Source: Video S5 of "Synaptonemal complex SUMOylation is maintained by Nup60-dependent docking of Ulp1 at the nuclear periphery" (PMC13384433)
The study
The authors use budding yeast (diploid SK1 strains) undergoing meiosis in sporulation medium to ask how nuclear pore basket proteins, the SUMO protease Ulp1 and the Polo-like kinase Cdc5 relate to meiotic chromosome behaviour.

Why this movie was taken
It tests the effect of Cdc5 on Ulp1. Cells lack NDT80, so they arrest in meiotic prophase I, and carry a copper-inducible CDC5 allele, switched on with 50 µM CuSO4 at 5 h in sporulation medium. One video of the pair (S4, S5) uses active CDC5 and the other a kinase-dead version; this one is probably active CDC5, but the file carries no label. Green is Ulp1-GFP; magenta is the histone Htb1-mCherry, marking the chromatin of the nucleus. Single panel, live widefield imaging in a microfluidic chamber at 30°C. The paper gives 15 min intervals after induction; no clock is printed. Scale bar 2 µm.

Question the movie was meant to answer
Where is Ulp1 in the cell over time after the CDC5 allele is induced, and does its distribution relative to the nucleus depend on Cdc5 kinase activity?

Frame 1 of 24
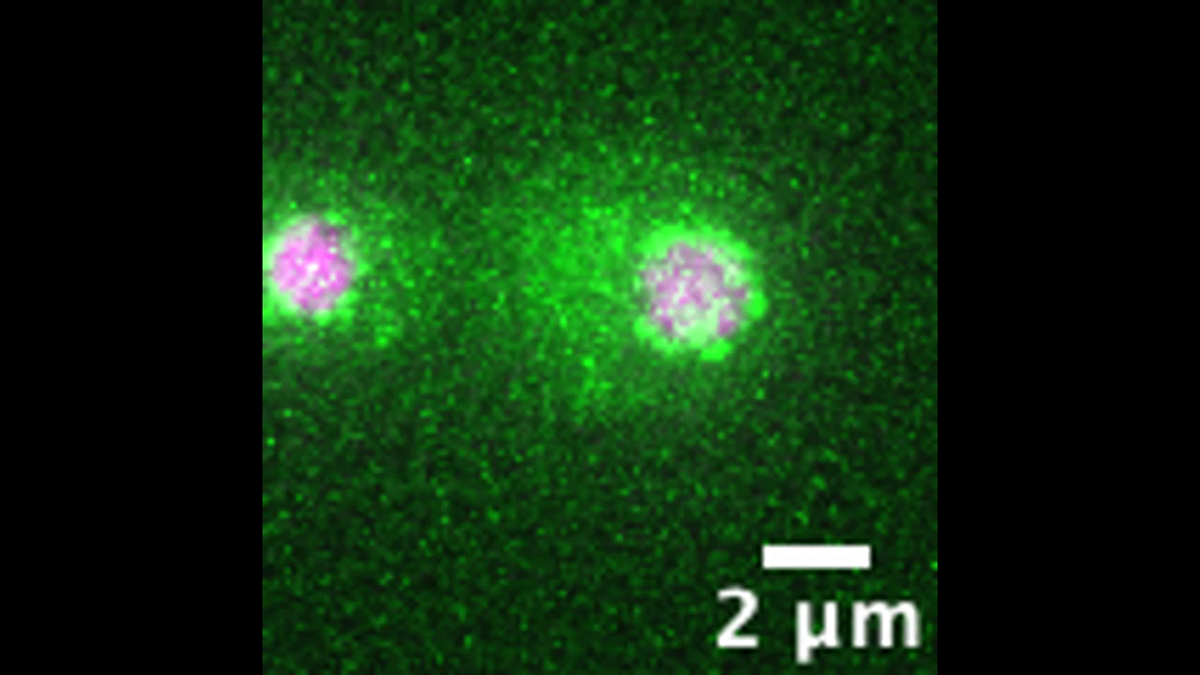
In these diploid yeast cells, Ulp1, the protease that matures SUMO and strips it from target proteins, is concentrated at the nuclear periphery. Ulp1-GFP forms a nearly complete but patchy rim around the Htb1-marked chromatin, with brighter clusters at several points. From other work, Ulp1 is held on the nuclear side of pore complexes by basket proteins and karyopherins, which restricts the substrates it can reach; the patches are probably clustered pores, although single pores cannot be resolved here. Ulp1 signal over the chromatin may be partly nucleoplasmic, but in widefield it also includes rim above and below focus. The weaker haze on one side of the nucleus could be cytoplasmic Ulp1 or autofluorescence.

Without Ndt80, cells stall in prophase I, typically at pachytene with homologs synapsed, and do not make the Cdc5 that normally drives exit. Consistent with this, each cell has one compact, undivided chromatin mass, about 2 µm across in the central cell. The neighbour has a fainter Ulp1 rim, so cells differ at the outset.

Copper now supplies Cdc5 alone, testing whether the kinase is enough to release Ulp1 from the pores. At this presumably early time point, Ulp1 is still largely perinuclear, giving the baseline for any later loss or redistribution.

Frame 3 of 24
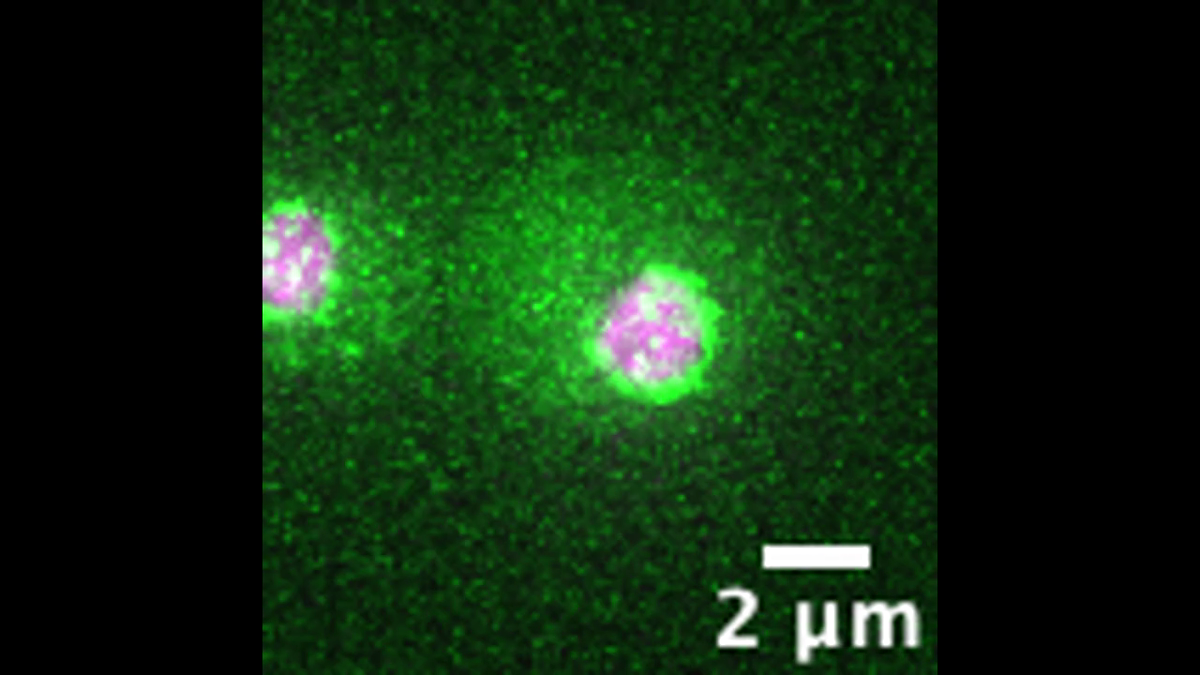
Ulp1 remains anchored at the nuclear periphery in both cells, with no release so far. If frames are 15 min apart, about 30 min have passed, and copper-induced Cdc5 may still be accumulating or may not yet have acted on the pore-basket anchor. The chromatin is still one undivided mass, as expected while Ndt80 is absent.

Within the rim, Ulp1 patches rearrange between time points, but an arc facing the diffuse haze stays weaker. In other work, Mlp-containing baskets, and Ulp1 with them, are depleted from envelope next to the nucleolus. That could explain the arc, as could a pore-poor vacuole contact; neither structure is marked here.

The central nucleus also moves by roughly 1 µm, both relative to its neighbour and within its own cell. Actin-driven prophase movements are known to pull on the envelope through telomeres and to deform it (PMC8656277), so they may contribute, but rotation of the cell in place could do the same. The neighbour's rim stays somewhat dimmer than the central one, with no change in its strength.

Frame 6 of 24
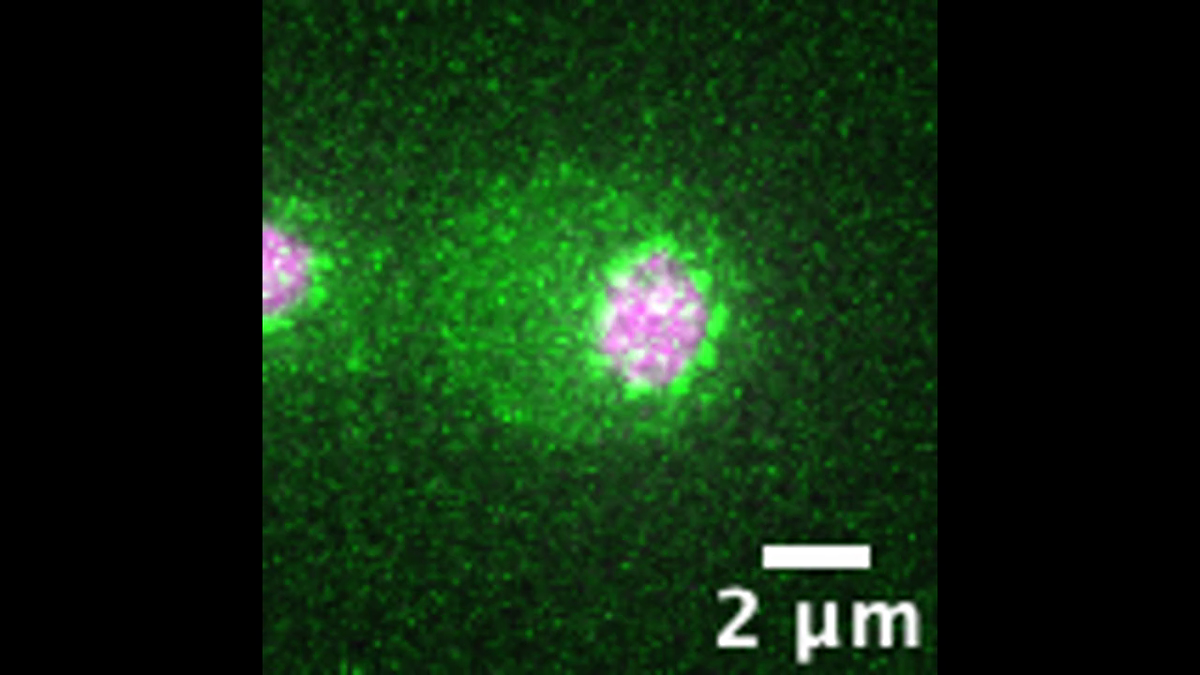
Ulp1 is still held at the nuclear envelope, and the amount there has not measurably fallen. By about 75 min, if frames are 15 min apart, the central cell's rim looks more beaded, as separate patches, but the patches are as bright as at the start and now surround the whole nucleus, including the flank that was weak before. Beading without loss points to pore clustering or a change of focal plane rather than release.

The diffuse Ulp1-GFP signal fills a rounded area about 6 µm across, so it is probably the cytoplasm of a cell with an off-centre nucleus rather than a local structure. It shows on the far side of the nucleus because the nucleus now lies further from the cell edge; the haze itself does not brighten.

In other work, Cdc5 phosphorylates Nup60 and detaches it from the pore core in meiosis I, and induced CDC5 does so within an hour in the same ndt80 arrest (PMC9754704). If Cdc5 is already acting here, Ulp1 release lags behind Nup60 loss; alternatively, induction in the chamber may simply be slower. Neither protein is visible.

The chromatin stays undivided. Its slight elongation now could reflect envelope deformation or rotation.

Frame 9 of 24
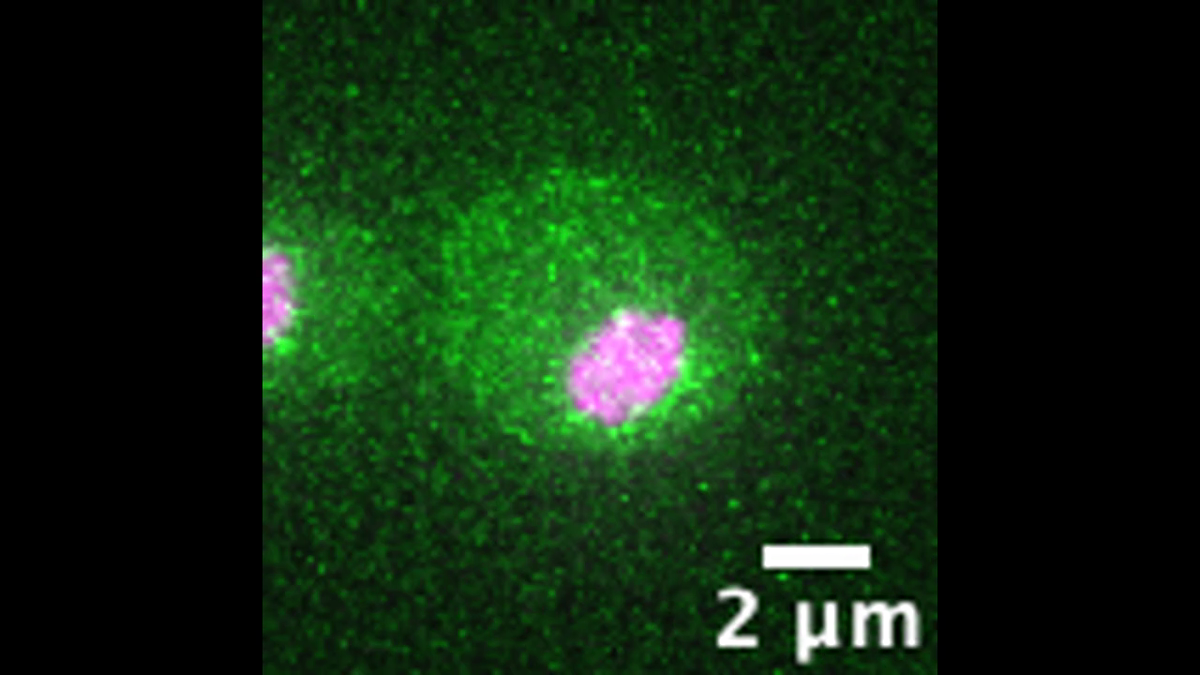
Ulp1 is now leaving the nuclear periphery of the central cell. At about 90 min, assuming 15 min intervals, patches still line the whole nucleus. By about 105 min only scattered clusters remain, and by about 120 min one arc on the flank nearest the cell edge, with small traces elsewhere. The diffuse Ulp1-GFP signal in the cytoplasm stays level while the rim fades, so bleaching, which would dim both, fits poorly, and pore clustering would not remove signal. The haze does not visibly gain either, so release into the rest of the cell is inferred from the loss at the rim; a thin rim spread through a whole cell would add little brightness. The neighbour's rim also weakens.

Ulp1 overlap with the chromatin falls too, to little above the cytoplasmic level. Much of this is probably loss of the rim above and below focus, and it suggests the freed protease does not concentrate in the nucleoplasm. Loss of the Nup60-dependent anchor is a plausible cause: in the same arrest, active but not kinase-dead Cdc5 detaches Nup60, and Mlp1 stays on pores when Nup60 leaves in meiosis I, so the whole basket need not be lost (PMC9754704).

Chromatin remains one mass but is more angular and elongated. In other work, Cdc5 alone triggers synaptonemal complex disassembly in ndt80 cells, so chromosome reorganisation may contribute, as may rotation.

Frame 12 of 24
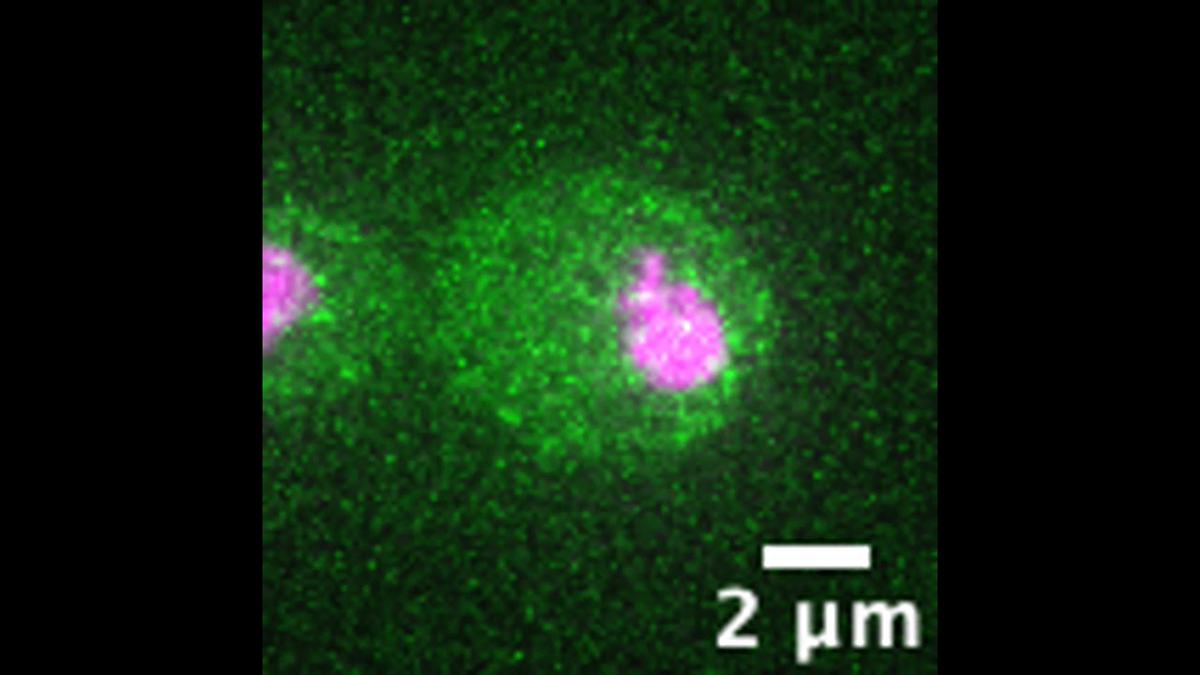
Ulp1 is now mostly dispersed, and the cell does not rebuild its perinuclear pool in this interval. The last arc is gone by about 135 min, assuming 15 min intervals, leaving isolated specks that persist to about 165 min, while diffuse Ulp1-GFP still fills the cytoplasm. Most of the relocation was therefore complete just before or at the start of this interval. The haze does not brighten, as expected if a thin rim is diluted into a much larger volume, though some Ulp1 degradation cannot be excluded. The nucleus itself is now only slightly brighter in Ulp1 than the cytoplasm, so the protease is neither concentrated in it nor shut out.

The chromatin is now changing more visibly than Ulp1. A small lobe appears at one edge, and by the latest time point a narrow projection about 0.7 µm long and 0.5 µm wide extends from a still-undivided mass. It could be the rDNA, or a chromosome region pulled by telomere-led movement after Cdc5-driven synapsis loss; rotation may have brought it into view. It is not evidence of nuclear division. The neighbour's chromatin also looks more pointed, but it is only partly visible.

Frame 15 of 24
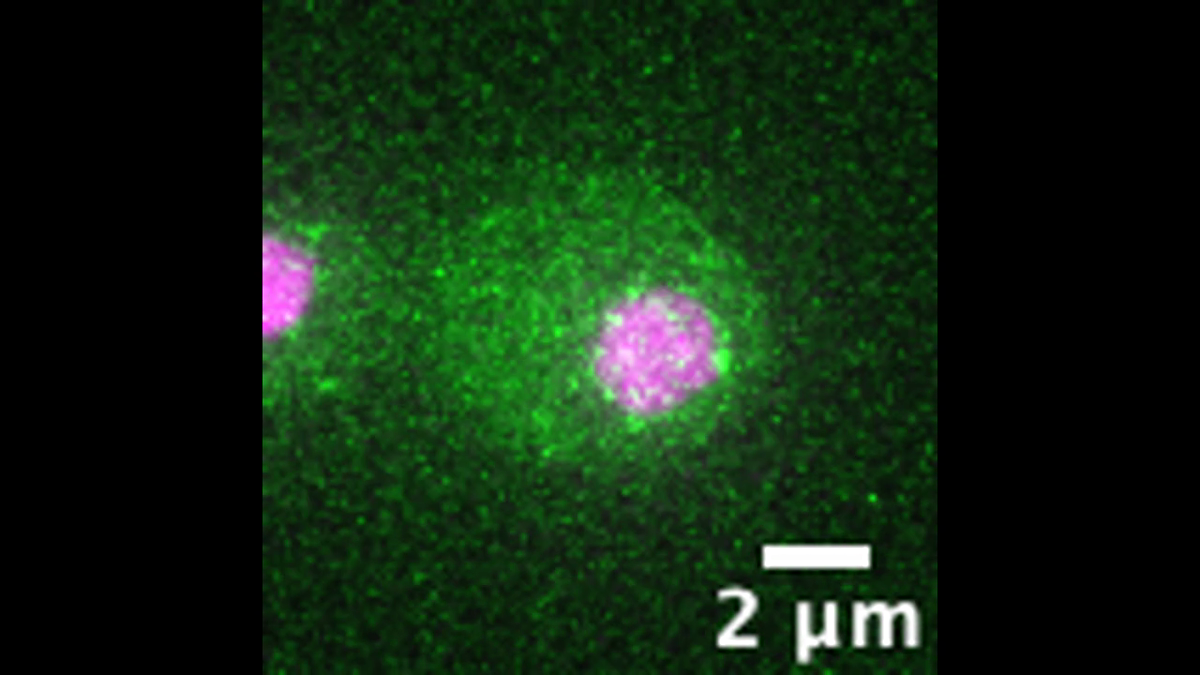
A small amount of Ulp1 is now back at the nuclear envelope, although most stays dispersed. By about 195 min, assuming 15 min intervals, Ulp1-GFP forms a clear arc along one flank of the central nucleus with small spots elsewhere. By about 210 min the arc has shrunk to a bright cluster and a weak, broken rim. Some pores may be regaining basket anchors as phosphatases counter Cdc5 or its level falls. Rotation or focus could instead have exposed remaining clusters, and the arc's shrinkage argues against steady recovery.

The chromatin has lost its projection by about 180 min and becomes a rounder mass, about 2.4 µm across, with weaker Htb1 signal. The protrusion was thus transient or turned out of view, and the nucleus has not divided. The rounding could reflect relaxed chromatin after synapsis loss, but a different viewing angle remains possible. Ulp1-GFP over the chromatin also rises slightly between about 180 and 210 min, which could be envelope clusters above or below focus or a small nucleoplasmic pool.

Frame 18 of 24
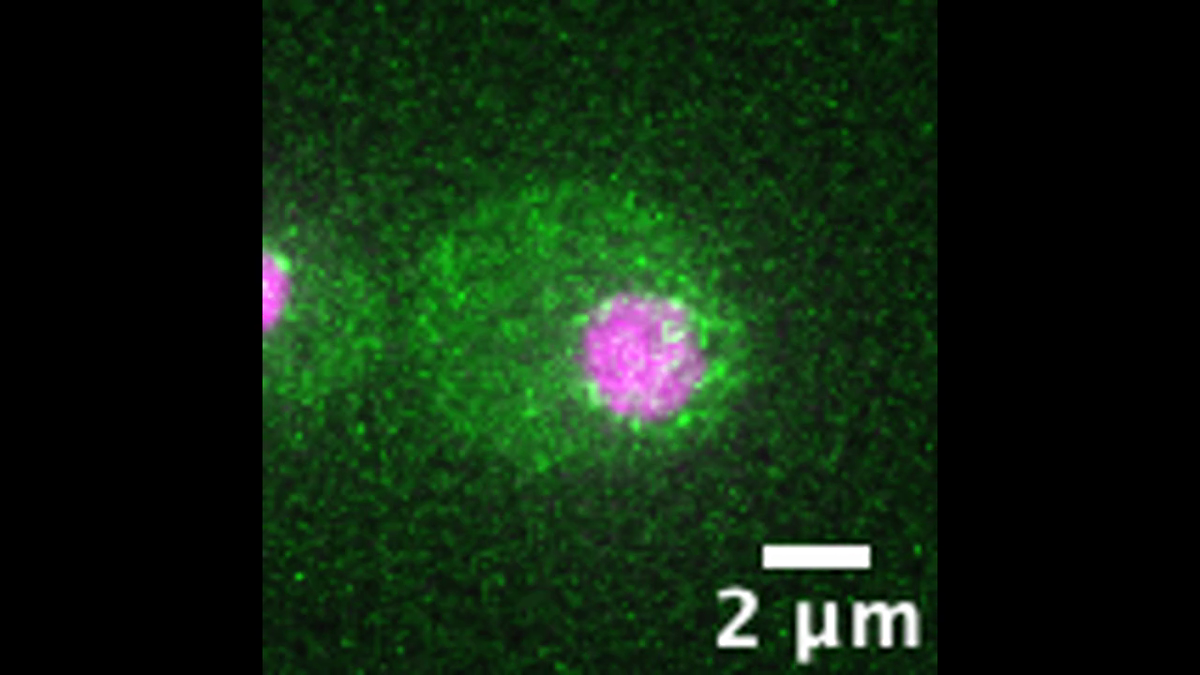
Ulp1 stays mostly dispersed, with a small residual pool at the nuclear envelope that shifts without growing into a full rim. At about 225 min, assuming 15 min intervals, a bright Ulp1 cluster appears on the flank opposite the earlier one, and beads trace roughly half of the envelope. The cluster stays bright at about 240 min and then weakens by about 255 min, when other clusters stand out on the far flank, partly over the chromatin edge. This argues against steady re-anchoring, which I considered in the last note. Some pores probably keep or briefly regain Ulp1 binding sites while Cdc5 suppresses most anchoring; pore movement or nuclear rotation could relocate the clusters.

The chromatin remains one rounded, undivided mass of similar size, so the compact shape has now lasted over an hour and Ulp1 dispersal has not been followed by nuclear division. That fits Cdc5 altering the nuclear periphery without the full Ndt80 programme. A small Htb1-poor notch at about 240 min could be nucleolar territory, but it is not sustained and has no marker.

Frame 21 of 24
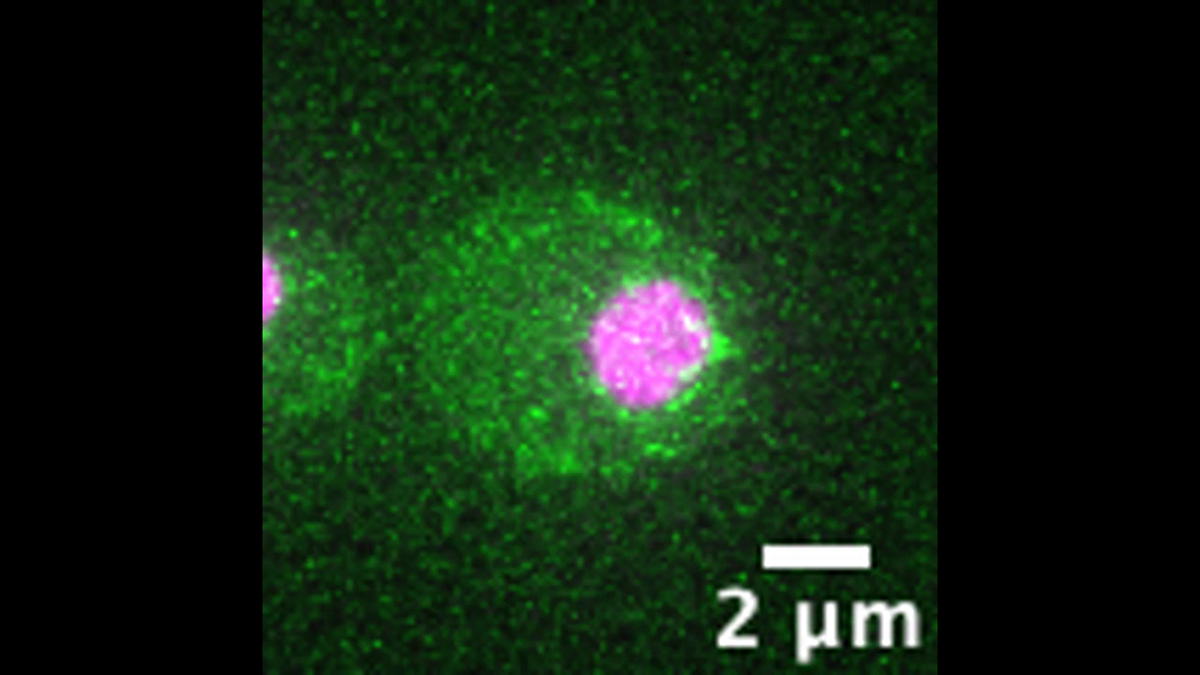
Ulp1 stays mostly dispersed, and its small envelope-associated pool keeps changing place without rebuilding a rim. From about 255 to 300 min, assuming 15 min intervals, scattered beads give way to a bright arc on the flank facing the nearest cell edge. Ulp1 then concentrates along an adjacent flank, and finally in a compact focus with a weak, broken arc beside it. Because the bright region moves rather than spreads, this probably reflects a few Ulp1-retaining pore clusters carried by envelope movement or nuclear rotation; brief rebinding is also possible. The last focus projects about 0.5 µm beyond the chromatin, so it could be a pore cluster on envelope away from the chromatin or a cytoplasmic aggregate.

The nucleus moves nearly 1 µm in the last step, so it remains mobile. The chromatin becomes briefly oval and then round again, but stays undivided: some three hours after Ulp1 was largely dispersed, the prophase block to nuclear division still holds.

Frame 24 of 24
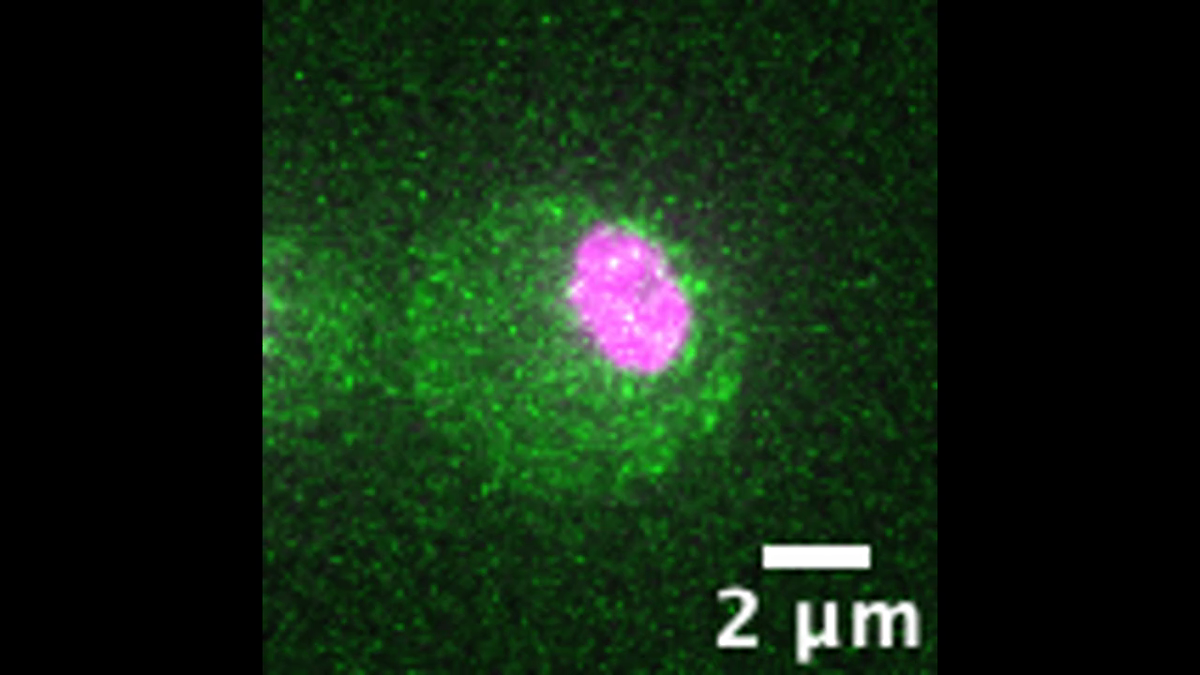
Ulp1 ends the movie mostly dispersed, and the envelope pool still does not recover. At about 315 min, assuming 15 min intervals, the focus seen earlier lies against the same flank as a broader cluster, so it was more likely envelope-associated than the cytoplasmic aggregate I considered. It then thins to a weak arc and, by about 345 min, to scattered beads. These sites probably lose Ulp1 or turn out of focus. At about 330 min small Ulp1-GFP patches also lie near the cell edge, away from the chromatin and almost as bright as the envelope sites, so not every bright spot at this stage need be a pore cluster.

The chromatin lengthens from a round mass to an oval about 3 by 2 µm while the nucleus shifts by nearly 1 µm. Cytoskeletal pulling through telomeres or a changed viewing angle could explain this. It is not anaphase, because the mass never separates.

The central cell thus loses most perinuclear Ulp1 within about two and a quarter hours and remains undivided in prophase arrest. This fits active Cdc5 releasing the pore anchor. In the companion movie, presumably the kinase-dead version, Ulp1 keeps a beaded rim over the same number of frames, which supports a need for kinase activity, though neither file states its allele.

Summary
In these prophase-arrested yeast cells, Ulp1 starts concentrated at the nuclear envelope; in other work, pore baskets and karyopherins hold it there (PMC3216068). Times assume 15 min intervals counted from frame 1. The central cell keeps a full Ulp1 rim, increasingly beaded but undiminished, for about 75–90 min (frames 6–7). The rim is then largely lost between 90 and 120 min (frames 7–9) and reduced to specks by 135 min (frame 10), while Ulp1-GFP persists at an almost level intensity throughout the cytoplasm. Cdc5-driven loss of the Nup60-dependent anchor is a plausible cause, but neither Cdc5 nor Nup60 is visible here. From about 195 min, small Ulp1 arcs and clusters come and go at the envelope, without rebuilding a rim by 345 min (frame 24). The chromatin changes shape, with a transient projection near 165 min, a rounder mass afterwards and an oval at the end, but never divides. Ulp1 dispersal is therefore separable from nuclear division, as expected without Ndt80.

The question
The movie answers where Ulp1 is in the central cell: perinuclear at first (frames 1–7), largely lost from the rim by frames 9–10, and mostly dispersed with a weak, variable envelope pool through frame 24. The neighbour's rim also weakens, but that cell drifts out of view, so the time course rests on essentially one cell. Dependence on Cdc5 kinase activity cannot be read from this movie alone, because the file does not identify the allele. The companion movie, presumably kinase-dead, supports it: that cell keeps a beaded Ulp1 rim through all 24 frames. The pairing also argues against bleaching, since the rim survives there and here it falls while the cytoplasm holds steady. In other work in the same arrest, active but not kinase-dead Cdc5 detached Nup60 (PMC9754704). Allele labels and more cells would settle it.

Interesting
1. Ulp1 lost from the envelope does not visibly concentrate over the chromatin: signal there drops from about 1.4–1.5 times the cytoplasmic level to about 1.1–1.25 times (frames 6–13). Nor does the cytoplasm brighten, so its share of the freed Ulp1 is inferred from dilution. The protease may equilibrate across both compartments, or some may be degraded. Confidence is moderate, because widefield blur mixes nucleus and cytoplasm, and the companion cell has a similar haze with its rim intact. Confocal quantification with a nuclear import reporter, plus Ulp1 and SUMO blots, would test this.

2. A few Ulp1 patches persist or return and change position (frames 14–23). Some pores may resist Cdc5 or briefly regain anchors. Confidence in the patches is fairly high, but low in the cause, since rotation and focus could contribute and some late bright spots lie away from the nucleus. Z-stacks with tagged Nup60, Mlp1 and a core nucleoporin would separate these, as would Cdc5 washout or inhibition.

3. A chromatin projection about 0.7 µm long appears by about 165 min (frame 12) and is gone by 180 min. It could be rDNA or a telomere-pulled region freed by synapsis loss. Confidence is low, with one event in one cell. Marking rDNA, telomeres and Zip1, with and without latrunculin or Csm4, would test it.

